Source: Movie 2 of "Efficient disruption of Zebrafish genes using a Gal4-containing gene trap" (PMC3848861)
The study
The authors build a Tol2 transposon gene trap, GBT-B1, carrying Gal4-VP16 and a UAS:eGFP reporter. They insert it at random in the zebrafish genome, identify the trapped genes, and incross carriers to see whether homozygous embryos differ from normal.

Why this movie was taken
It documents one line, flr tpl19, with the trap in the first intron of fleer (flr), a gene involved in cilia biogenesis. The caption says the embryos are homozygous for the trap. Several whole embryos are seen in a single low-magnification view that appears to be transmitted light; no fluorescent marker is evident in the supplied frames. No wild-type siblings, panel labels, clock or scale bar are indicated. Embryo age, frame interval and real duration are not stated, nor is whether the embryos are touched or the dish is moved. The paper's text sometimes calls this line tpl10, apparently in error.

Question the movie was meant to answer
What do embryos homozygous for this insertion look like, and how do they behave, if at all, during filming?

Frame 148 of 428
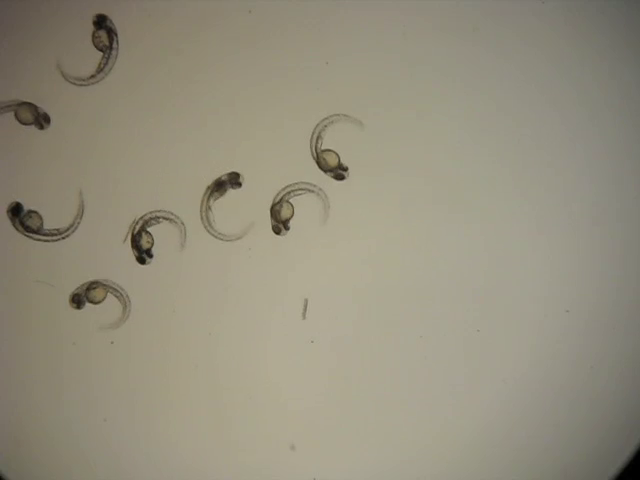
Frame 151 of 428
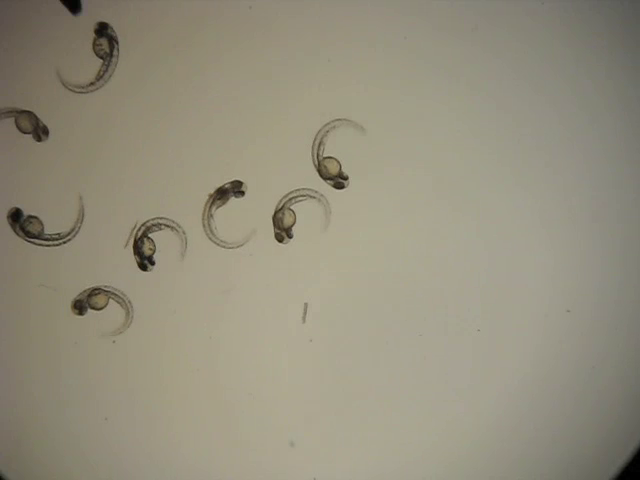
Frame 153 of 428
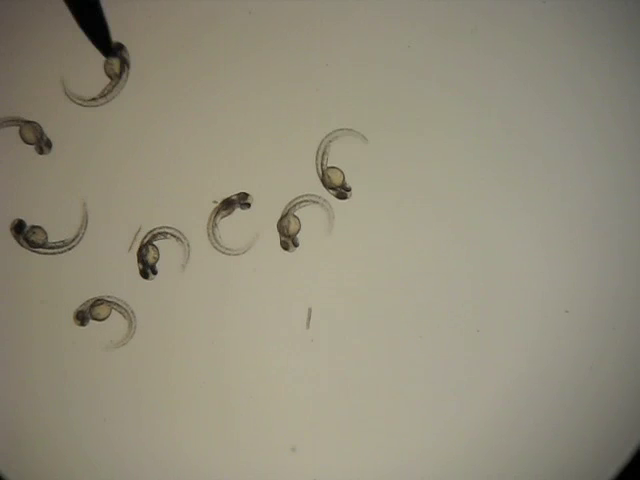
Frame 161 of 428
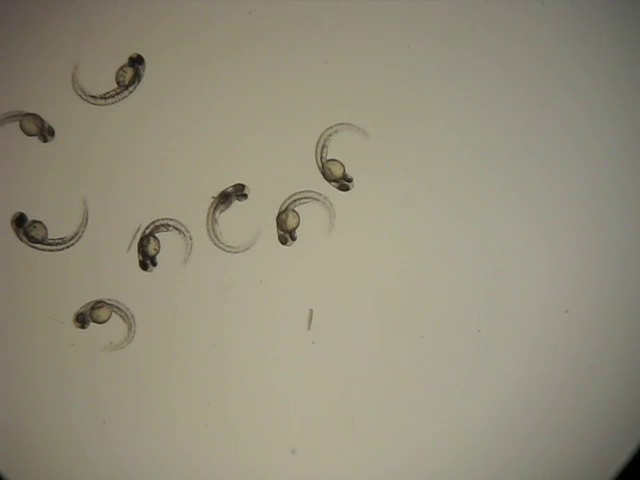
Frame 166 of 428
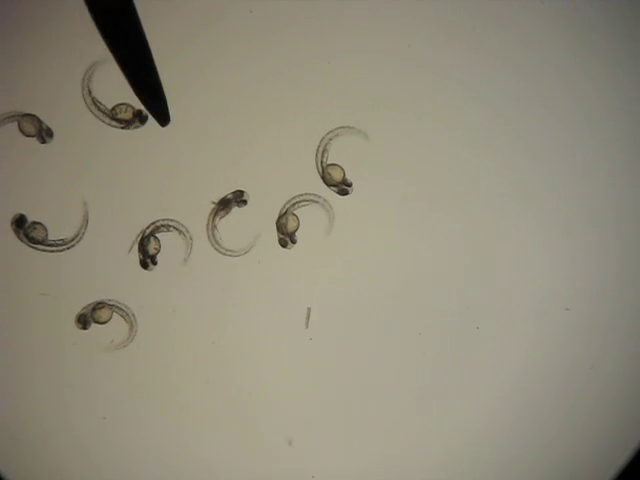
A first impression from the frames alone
Touch response disappears for several contacts and then returns, in an order that simple habituation does not readily explain. Seen: after the first bout ends near 131, head pushes (153-166) and back contacts (185-214) move the body passively, with no visible bout. A contact near 228 then evokes a full ring bend and circling. Only about 14 frames separate the last clear silent contact from the effective one. Inference: habituation that built up over closely spaced contacts should have been strong at that point. Recovery from the long first bout, a stronger touch, or a more sensitive site nearer the tail fits somewhat better; dishabituation by a stronger stimulus remains possible. Probe force is unknown and only one animal was tested.

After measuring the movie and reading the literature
One prodded embryo ignores touches, then responds
After a long touch-evoked bout of circling, one curly-bodied zebrafish embryo showed no visible response to six of six probe contacts on its head and back, then circled again when the probe swept in from its tail side; this single uncontrolled sequence cannot say why.

What this film cannot test comes first. Probe force, depth and frame rate are unknown, no sibling was filmed, and touch site, time since the bout and probe path changed together. Any cause is therefore inference from one animal.

The behaviour itself is visible. One curly-bodied embryo of a fleer gene-trap line goes from rest to a ring bend at frame 54, with the probe beside its rostral back, and circles until about 131. Six head and back contacts follow, between 152 and 214, and none of the six evokes a visible bout. Five clearly move the body; one is light. Eye-to-tail distance stays at 66-72 pixels in 75 of 78 frames, against 39-83 in the bout. Rigid alignment across the two head contacts gives 0.991 and 0.981, against 0.995 for quiet pairs. The later back contacts are less secure: alignments spanning them fall to about 0.96, three frames could not be segmented, and the embryo drifts slightly after release. A one-frame twitch remains possible.

The interpretation needs correcting. Between 214 and 228 the probe leaves and returns beyond the tail, then sweeps 67 pixels in one frame across the tail region; the ring bend appears at 228 and circling lasts to about 288. The one effective contact in seven after the bout was thus the only one from the tail side. Speed is a weak explanation, since a silent head strike moved at 64 pixels per frame. The order does not argue against habituation in general, because zebrafish touch habituation is partly input-specific. Habituation still explains poorly why the first post-bout contact, 22 frames after the bout, already failed.

Low excitability after the bout fits that failure. It fits less easily the sixth contact, silent 82 frames after the bout, with success at 97. In frog tadpoles, swimming depresses later swimming, but in the passages I read episodes are shortened and slowed, not abolished. I give about 65% to post-bout depression, changed site, or both, without being able to separate them.

The paper reports curvature and kidney defects for this line, not touch responses; its flr still figure, S4B, was not available. The other movie cannot test the pattern. The nearest paper is the zebrafish habituation study. What remains new is one uncontrolled sequence in one embryo, with nothing tying it to cilia.

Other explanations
1. Stronger touch at 228: projected speed 67 px/frame against 64 for the silent head strike at 165. This weighs against speed alone, but compares one strike with one strike at another site; force and depth are unseen. About 0.15.
2. Input-specific habituation with a fresh tail pathway: zebrafish touch habituation is partly input-specific (0.150 trained, 0.450 at another site on the same side), so the order does not argue against habituation in general. Against: that protocol used 120 pulses on the head only; here the first post-bout contact already failed. About 0.12.
3. Dishabituation: not needed, not testable. About 0.03.
4. Missed twitches, or a spontaneous bout at 228: onset coincides with the probe's arrival in both bouts (54, 228), and no other bout is seen in this embryo in 428 frames. About 0.05.
5. Specific effect of fleer loss: no sibling, so no evidence for or against; it could coexist with any of the above.

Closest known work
Nearest opened: PMC6449028. 3-4 dpf zebrafish larvae stop responding to repeated head shocks or water pulses, partly input-specifically (the site test used shocks). Same: failure at one site with responsiveness elsewhere. Differs: controlled, many animals, 120 stimuli, head only, no long bout first.
PMC4635428 and PMC9616794 (opened): Xenopus tadpoles; a swim episode depresses the next through a sodium-pump afterhyperpolarization of up to about a minute. Same: dependence on time since a bout. Differs: frog, fictive swimming, later episodes shortened rather than absent.
PMC13642170 (opened): 2-day tail or head touch assay; no refractory test in passages read.
PMC11167523 (opened): cilia mutant elipsa, reduced brain activity; no touch test in passages read.
PMC4904276 and PMC4179717: title and abstract only.
Left as new: only this one sequence in one flr embryo; no new mechanism or group-level claim.

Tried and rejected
Hidden active bends: none found by eye-to-tail distance or by registration over contacts 1-2, with bouts as positive control; not excluded for contacts 3-6 at the same strength, because the probe or long gaps spoiled registration. A probe-masked registration of contacts 3-6 was not run within the call limit. Duplicate frames: none. View drift: about 20 px mainly over 146-154. Faster touch: 67 versus 64 px/frame. Movie 1: passive pushing in the sampled frames, but different age, gene and design; its responses were not scored. Neighbours: not aimed at by the probe, and the difference measure was uninformative because boxes overlap moving objects. Turning rate in bouts: undersampled, not used.

